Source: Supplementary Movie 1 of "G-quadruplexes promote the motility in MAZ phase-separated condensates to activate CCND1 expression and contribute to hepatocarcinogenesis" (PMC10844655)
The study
The authors study MAZ, a zinc-finger transcription factor that binds G-quadruplexes (four-stranded DNA structures), in relation to the CCND1 promoter and liver cancer. They test whether MAZ forms condensates, with purified protein and in cells, and what physical properties these have.

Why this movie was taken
It is part of the basic description of full-length MAZ protein on its own, with no cells and no added DNA. MAZ fused to mCherry (red) was made in E. coli, purified, and mixed with a buffer containing 125 mM NaCl and 10% PEG 8000, a crowding agent, then placed between a glass slide and a coverslip. Red marks mCherry-MAZ; the red round bodies are protein droplets. Single panel, fluorescence only. The two white arrowheads are drawn on by the authors; the paper does not explain them. Scale bar 25 µm. The frame interval and total duration are not stated for this movie, and no clock is printed. The protein concentration is not given for this movie (15 µM is one concentration used in these assays).

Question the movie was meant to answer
How do mCherry-MAZ droplets behave over time, in particular when neighbouring droplets come into contact?

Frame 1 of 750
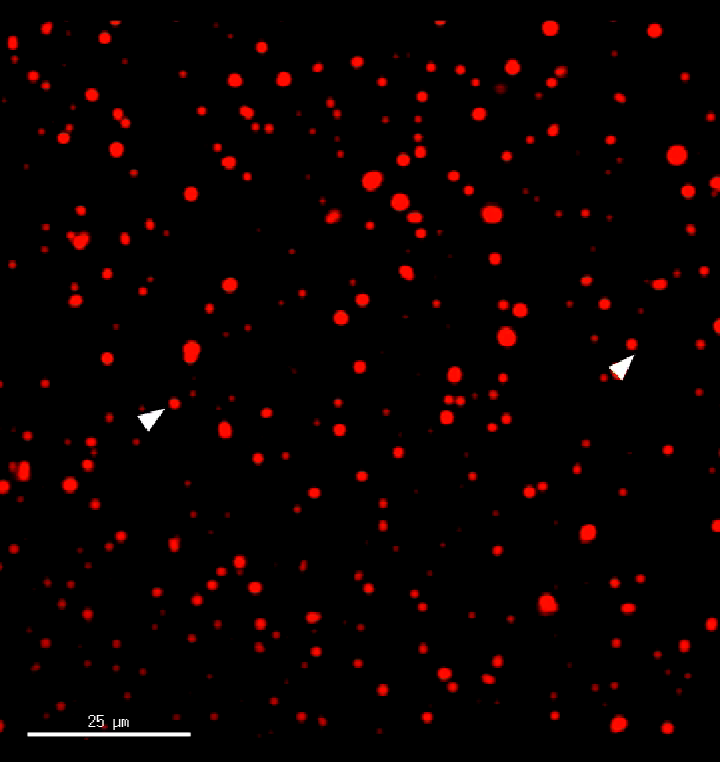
Purified mCherry-MAZ has already separated into two phases here: protein-rich droplets sit in a dilute solution that looks black by comparison. MAZ carries C2H2 zinc fingers that bind DNA, plus proline- and alanine-rich stretches predicted to be disordered. In other transcription factors, such flexible regions make many weak, short-lived contacts, and they may help hold the droplets together here. They are probably not the only source, because the same study also films droplets of a fragment named for zinc fingers 3-5. PEG 8000 takes up volume and favours protein-protein contact, while 125 mM NaCl partly screens charge. With no DNA or cell factors added, assembly at this point needs only the fusion protein and crowding.

Hundreds of separate bodies are present, from below 1 µm to about 3 µm across. Most are round, as expected if surface tension shapes a liquid, but roundness alone does not prove fluidity. A few are elongated or two-lobed, such as the pair above the left arrowhead; these could be droplets caught partway through fusing, or bodies that touch or overlap without merging. The faint, small ones may be tiny or out of focus.

The test is what happens on contact. Liquid droplets should merge and relax into one larger sphere; gel-like or solid ones should stick and keep their outlines. Each arrowhead marks a small, round droplet that, for now, stands alone.

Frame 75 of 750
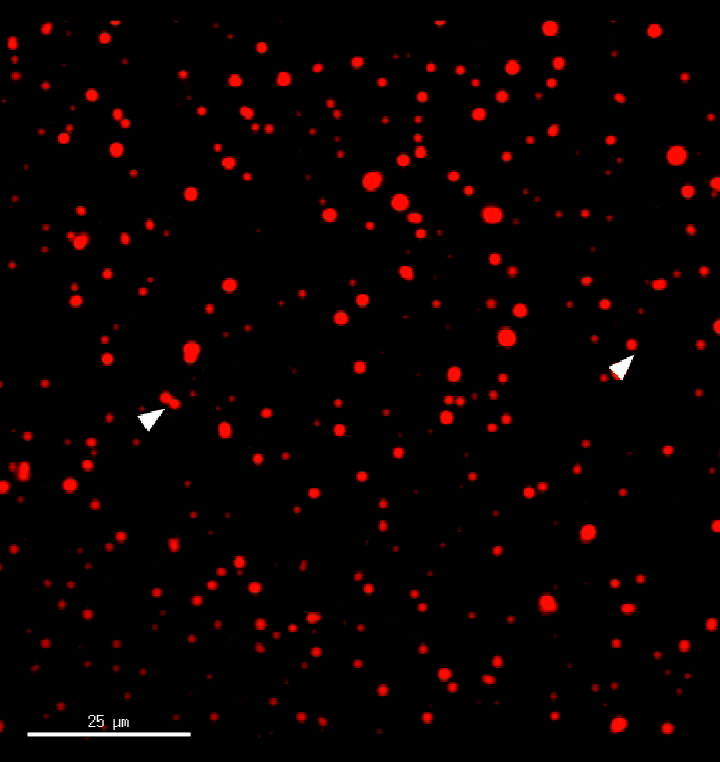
A second MAZ droplet has reached the one at the left arrowhead. It first appeared dim and separate, then brightened and closed the gap; now the two touch as a two-lobed body with a visible waist. They have met but not yet merged, so this pair does not yet show fluidity.

A clearer sign comes from the upper middle, where an irregular, elongated body became one compact, round droplet within about 40 frames and stayed round. Surface tension pulling a fused pair into a sphere would do this, though tilting or settling of a dim body could contribute. In contrast, the two-lobed body above the left arrowhead has kept its shape, which argues against quick fusion there; slow relaxation, adhesion to glass or simple overlap could explain it.

Most droplets hold position, probably resting on the glass, while a few drift or brighten in place, probably as they settle into focus. New contacts seem to come mainly from these mobile droplets. The right-hand marked droplet is unchanged.

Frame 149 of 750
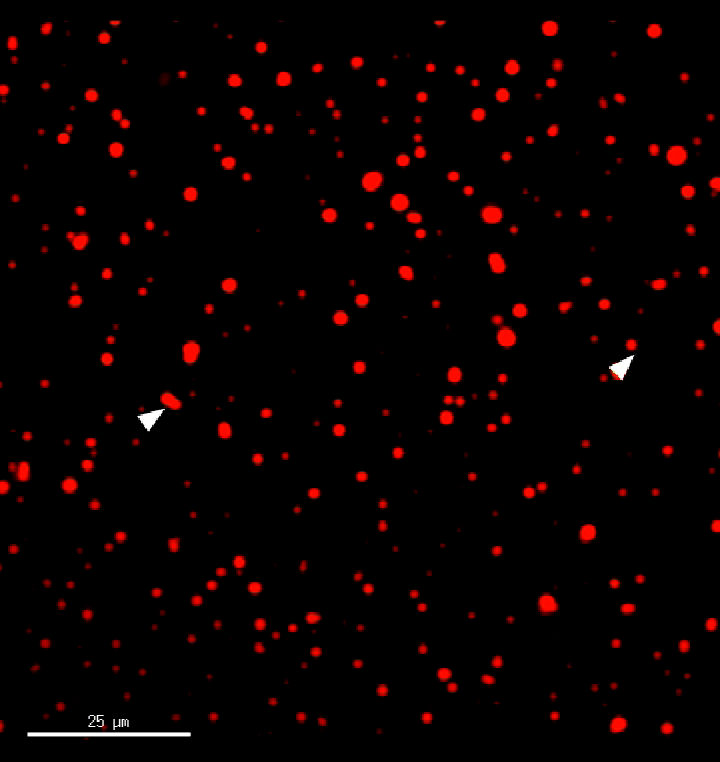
The touching MAZ droplets now begin to merge: at the left arrowhead, the waist widens from about 1.2 µm to about 1.6 µm by frame 105 and is no longer resolved by frame 149, leaving one smooth, capsule-shaped body that has also shortened slightly. Surface tension probably drives protein into the narrow neck, which is possible only if some MAZ-MAZ contacts break and re-form. Saturated signal could hide a shallow remaining waist, and the newcomer settling closer could add to the change.

A second pair, in the upper middle, looks just as joined but is weaker evidence. A dim, mobile droplet swings in beside a stationary one, meets its edge by about frame 101, and brightens abruptly into a shared outline by frame 115. That outline does not change through frame 149. With no gradual neck growth, a droplet dropping into focus partly over its neighbour fits as well as fusion.

Neither pair has become round; the left body is still about 1.8 times as long as wide. High viscosity, partial gelation or adhesion to glass could each resist that last step. The two-lobed body above the left arrowhead still keeps its shape, so contacts do not all resolve alike.

Drifting droplets keep supplying new contacts: one joins a small neighbour left of the right-hand arrowhead by about frame 141, though the marked droplet itself is unchanged.

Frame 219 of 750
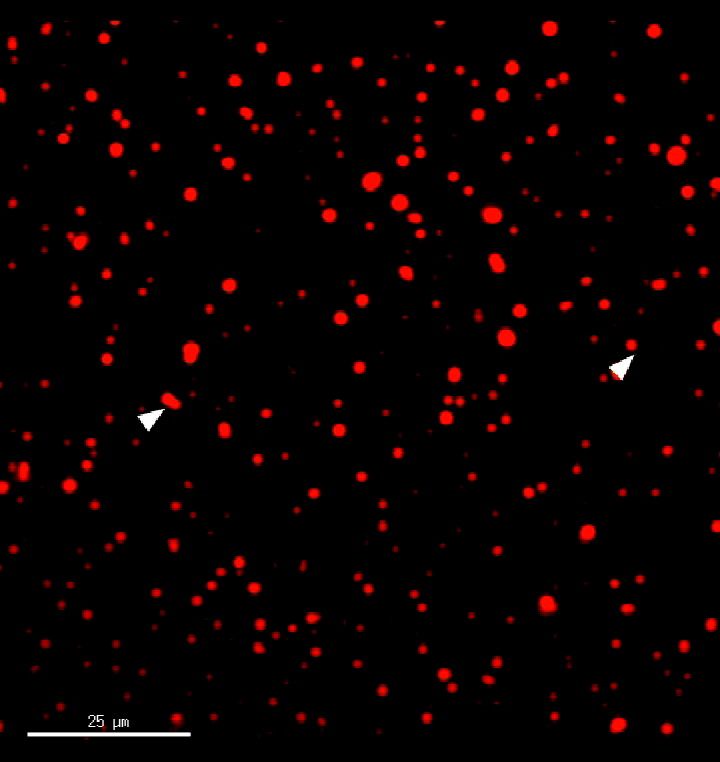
MAZ droplets that have joined are now nearly static. The body at the left arrowhead is still about 1.8 times as long as wide after 70 more frames, and elongated bodies in the upper middle and the two-lobed one above the arrowhead also keep their shapes. A freely suspended, simple viscous liquid should keep rounding until it is close to a sphere. A halt this early points more toward elastic resistance from partial gelation, or pinning to the glass, than toward high viscosity alone. Shape by itself cannot separate the first two.

Left of the right-hand arrowhead, the droplet that met a small neighbour in the previous interval also keeps its lopsided, elongated outline, so it gives no further sign of fusion, though it is near the resolution limit.

Proximity does not guarantee fusion. One dim droplet beside a large one in the upper middle drifts away, probably because it lay at a different height and never touched. Another moves toward the largest droplet at upper right by about frame 184, then stays beside it, still separate. Farther left, a brighter mobile droplet wanders beside a smaller stationary one and lies against it at frame 219. The right-hand marked droplet is unchanged.

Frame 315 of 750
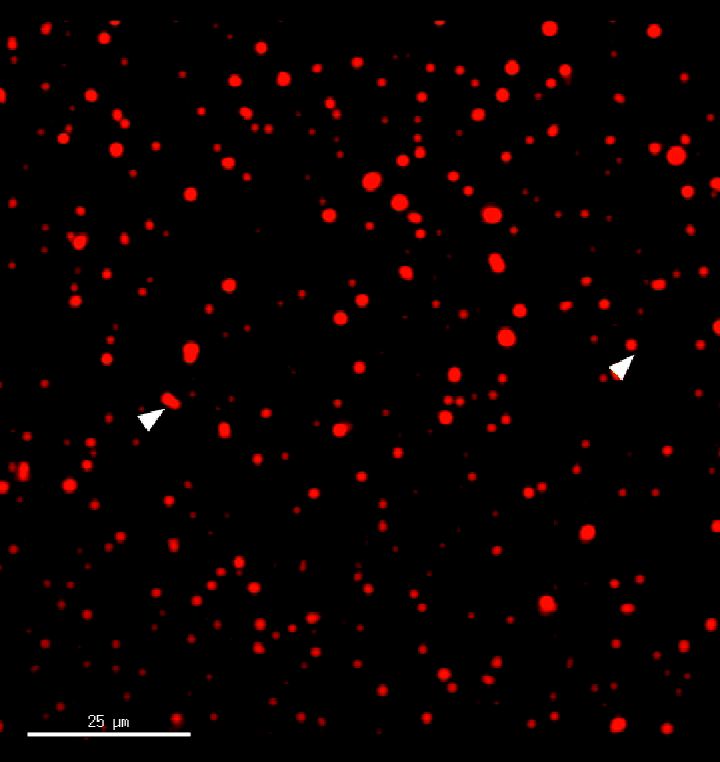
MAZ droplets keep meeting, but the older joined bodies have stopped changing shape, and one contact now comes apart. Near the middle of the field, a dim droplet comes up beside a round, stationary one by about frame 251, then brightens against its flank. By frame 315 they form a lopsided, elongated body, with the newcomer still dimmer. It probably settled obliquely from above; early neck growth or partial overlap would look alike here, so this is contact without proven fusion.

In the upper right, the mobile droplet that lay against a smaller stationary one at frame 219 still meets its edge at frame 235, then is separate by frame 251. Either the two overlapped at different heights, or they touched without sticking. The mobile one then holds still, and a faint, small droplet hangs on its side by frame 291.

A small droplet in the upper middle brightens and widens gradually, more like settling into focus than a single merger. A dim visitor stretches its outline around frames 287 to 301 and has largely left by frame 311.

The left-arrowhead capsule is still about 1.8 times as long as wide after another 96 frames, and the two-lobed body above it is unchanged, strengthening the case for gelation or pinning. The right-hand marked droplet remains alone.

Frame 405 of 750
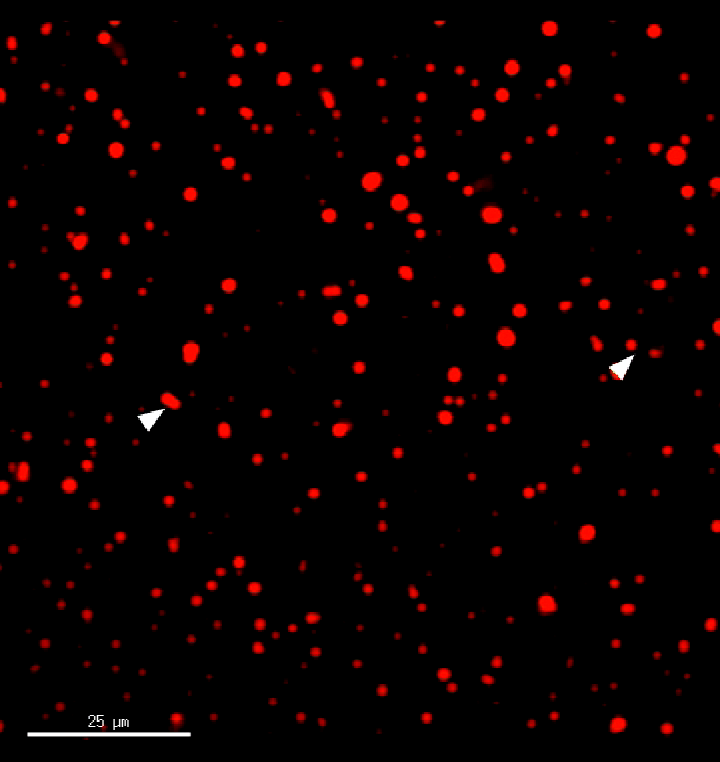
MAZ droplets keep raining down and pairing, and one arrival bears on why joined bodies stay elongated. Near the middle of the field, a dim body appears by about frame 357 and looks compact until about frame 371. It then looks elongated in changing orientations, and brightens by frame 405 as a capsule about 2.8 µm long and 1.6 µm wide. If it is one body, it was probably tumbling and already elongated before it settled, so glass pinning cannot be the only thing that keeps bodies elongated. Two droplets meeting as they settle could look the same.

In the upper middle, a newcomer joins a stationary droplet by about frame 335, and the pair stays elongated for the next 70 frames. Left of the right-hand arrowhead, another brightens against a small droplet, giving a lopsided pair. Nearer the centre, a small droplet seems to swell into a larger, round one within about 25 frames. It is a single mobile droplet that has wandered there since before frame 315, so it is probably moving into focus rather than fusing.

The lopsided mid-field pair and left-arrowhead capsule barely change. The right-hand marked droplet remains single, though a dim, mobile body hovers nearby.

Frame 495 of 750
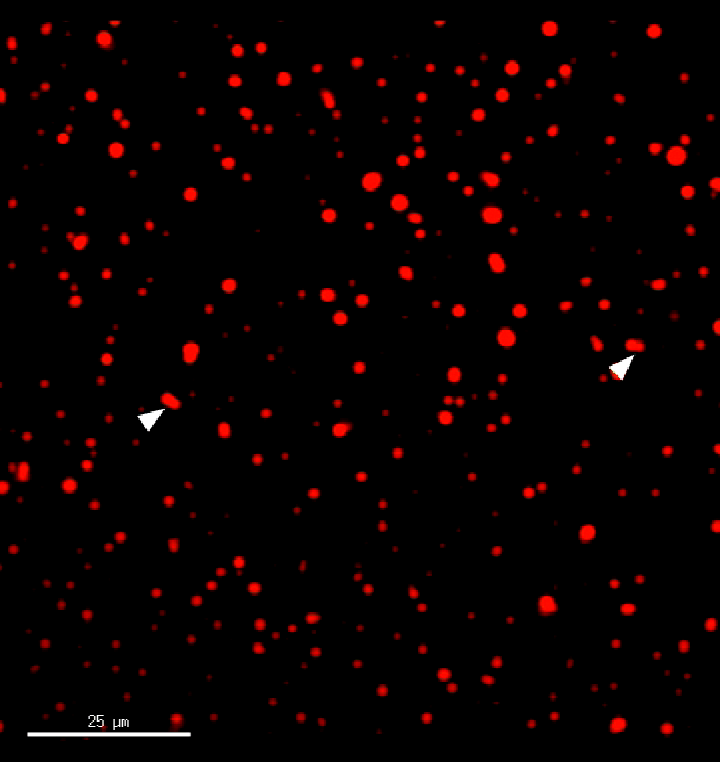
The right-hand marked MAZ droplet finally makes contact. The mobile body near it at frame 405 fades out by frame 421. Later that body, or another, brightens against the marked droplet's flank from about frame 471, and by frame 481 they share a lopsided outline about 3.0 µm long and 1.9 µm wide. It probably came in obliquely from another height. No distinct two-sided waist can be resolved, so overlap and early fusion look alike.

The mid-field capsule becomes a compact, round body by frame 421, within about 15 frames, and then stays still and round at about 2.2 µm across. It ends wider than the capsule was, and a sphere of the capsule's volume would be about 2.0 µm across. That favours rounding by surface tension over simply standing on end. If so, some MAZ droplets are fluid enough to round quickly, and bodies that stay elongated are pinned or stiffer. Tilting, coming into focus or spreading on the glass remain possible. In the upper middle, a mobile body looks compact around frames 441 to 471, then returns elongated, probably by tumbling or by pairing out of focus.

At upper left, a droplet gains a partner by about frame 431 and keeps a dimmer flank, so this is contact or stacking rather than complete fusion. The left-arrowhead capsule is unchanged.

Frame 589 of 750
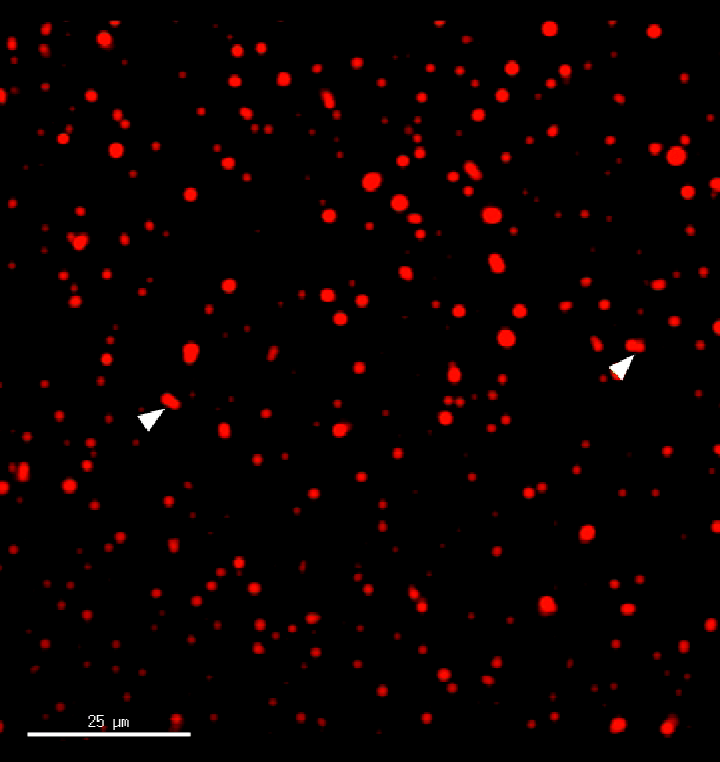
A mobile MAZ body now shows that joined droplets can stay elongated without being fixed to the glass. The body in the upper middle travels and swings from oblique to level and back, looks shorter around frame 557, then is again about 3.6 µm long and 1.9 µm wide at frame 589. That reversal fits tumbling, because a droplet that had rounded up by surface tension would not lengthen again on its own. Its persistence through about 94 frames means that pinning is not needed to hold a joined body elongated; slow internal relaxation, from high viscosity or partial gelation, probably contributes. It also makes tilting a stronger alternative for the mid-field capsule that seemed to round up.

The right-hand marked pair keeps its lopsided outline, still about 3.0 µm long, so no rounding is evident there. Just right of centre, a dim droplet appears beside a stationary one by frame 555 and forms a knob on it by frame 561. At the lower right, a dim visitor nears a round droplet by frame 551 and makes an elongated body with it by frame 589. Below centre, a faint body fills the gap between two stationary droplets from about frame 575. These are contacts, not proven fusions. The left-arrowhead capsule is unchanged.

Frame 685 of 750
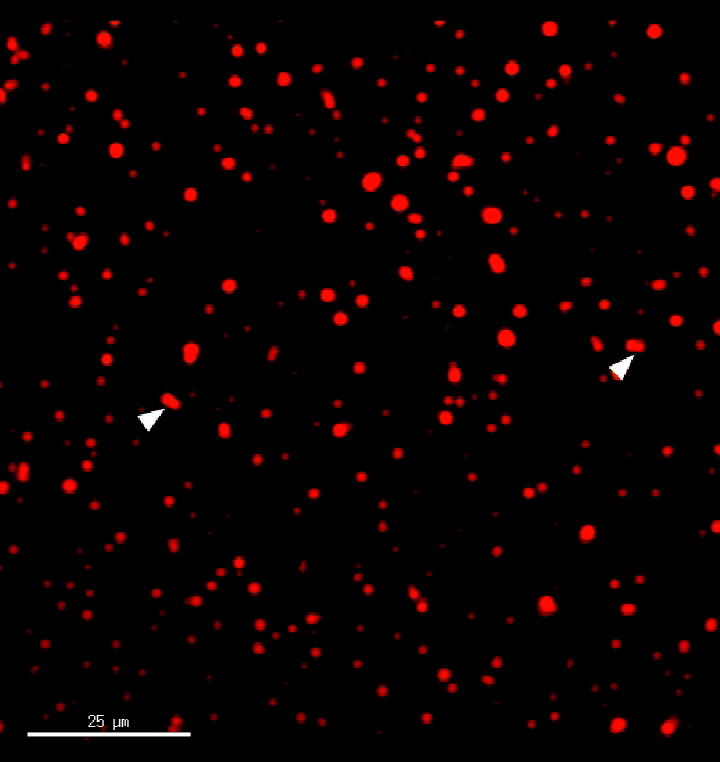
MAZ droplets are now building small chains and clusters that do not merge. At upper left, a drifting droplet wedges between two stationary ones by about frame 685 and makes a three-lobed cluster in which each droplet can still be recognised. Nearby, a dim body comes down on a small, faint droplet from about frame 665, and by frame 675 they look like one elongated body.

The mobile body in the upper middle has stopped moving, probably by sticking to the glass or to the small droplet beside it. It still swings and shifts up to frame 621, lies level by about frame 631, and then nearly holds its place and outline through frame 685. It never rounded up while it stayed in view as a mobile, elongated body, which extends the case for slow internal relaxation; from here on, pinning could add to it. Its lopsided outline, flat below with a bump above, could be a changed viewing angle or another small droplet joining.

A small droplet below and left of the right-hand marked pair gains a neighbour by frame 621 and remains elongated 64 frames later. At upper right, a small round droplet widens from about 1.1 to 1.7 µm, which could be fusion, stacking or a change of focus. The right-hand marked pair keeps its lopsided outline, and the left-arrowhead capsule is unchanged.

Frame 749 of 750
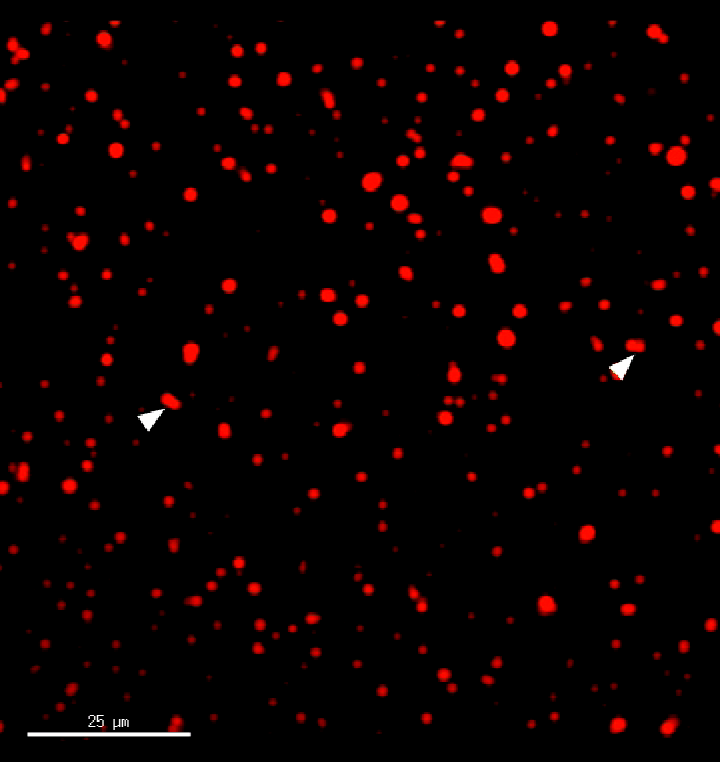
MAZ droplets are still meeting at the end of the movie, and apparent growth can reverse. At upper right, the small droplet that had widened to about 1.7 µm returns to about 1.1 µm by frame 711 as a dim visitor slides out from beside it and leaves. The two had overlapped without fusing, so a larger outline alone is not proof of coalescence. At a large droplet nearby, a newcomer hangs and shifts at its edge from about frame 705, then presses against it as a knob by frame 739.

In the upper left-centre, a dim droplet nears a small stationary one by frame 695, touches it by about frame 705, and forms a slanted body with it that keeps its shape for the last 30 frames or so. A second visitor fades around frame 729, and it or another brightens nearby by frame 749 without touching. The upper-left cluster keeps its three lobes.

The left-arrowhead capsule, still about 1.7 times as long as wide, and the lopsided right-hand pair do not visibly change. Taken together, this movie shows contact and some neck filling but little convincing rounding. An early halt rather than slow, continued rounding fits partly gelled MAZ droplets or glass adhesion better than high viscosity alone. Without a frame interval, the relaxation cannot be timed, and shape cannot show whether molecules still exchange inside; photobleaching recovery (FRAP) could test that.

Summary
Purified mCherry-MAZ separates into protein-rich droplets in crowding buffer without DNA or cell factors. MAZ's flexible regions may supply weak contacts, but the same study also films droplets of a fragment named for zinc fingers 3-5, so the fingers probably contribute. Droplets are already abundant at frame 1. Most stay in place, probably on the glass, while mobile ones keep arriving and create most new contacts.

At the left arrowhead, two droplets touch by frame 75 and their waist, about 1.2 µm, fills by frame 149. The resulting capsule then stalls at about 1.7 to 1.8 times as long as wide through frame 749. The right-hand marked droplet stays single until a neighbour contacts it by frame 481; that pair keeps a lopsided outline to the end, with no clear waist resolved. Two irregular or elongated bodies become compact and round, one by about frame 31 and one by frame 421, though tilting, focus or spreading on the glass could explain either. A mobile body is still elongated when it stops near frame 631, and a three-droplet cluster keeps its lobes from frame 685. Surface tension probably drives neck filling; partial gelation or glass adhesion explains an early halt better than high viscosity alone.

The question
The movie answers this partly. Neighbouring MAZ droplets can touch, stay together and sometimes smooth their shared neck, shown best at the left arrowhead (frames 75 to 149). Most followed pairs then remain elongated or lobed. Complete coalescence into a sphere is not convincingly shown. Close approach or overlap can also end in separation, as in the upper right by frame 251 and again by frame 711, so a larger outline alone is not fusion. This suggests limited fluidity, but with no frame interval or depth information, and with saturated signal, it cannot give a relaxation time or a definite material state.

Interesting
1. A mobile body stayed elongated from frames 495 to 621, apparently tumbling. MAZ's internal contacts, rather than glass alone, may block rounding. Confidence is moderate, because it faded out of focus. Fusing droplets in optical tweezers, away from glass, would test this.

2. Small, dim droplets largely persist between frames 1 and 749. They fade by about a quarter, to a similar extent across most brightness levels, which fits bleaching better than loss of the smallest ones. Protein may transfer slowly through the dilute phase, so growth by Ostwald ripening (large droplets gaining from small ones) would be minor. Confidence is low to moderate, because the duration is unknown and slight shrinkage could hide in the fading. Calibrated volumes over hours, plus dilute-phase concentration measurements, would test it.

3. The left-hand pair fills its neck and then stalls, whereas in the study's companion movie a larger pair of zinc-finger 3-5 droplets keeps rounding, from about 1.8 to 1.4 times as long as wide over 150 frames. Regions outside those fingers might make longer-lived contacts that arrest full-length droplets; in simulations, slow exchange between sticky sites causes such arrest [PMC11788481]. Crowding may add to it, since PEG 8000 hardens FUS droplets [PMC6406554]. Confidence is low: this is one pair of each, and the two movies may not share a frame rate. Fusing both proteins' droplets at several PEG levels on passivated glass, with z-stacks and FRAP, would test it.

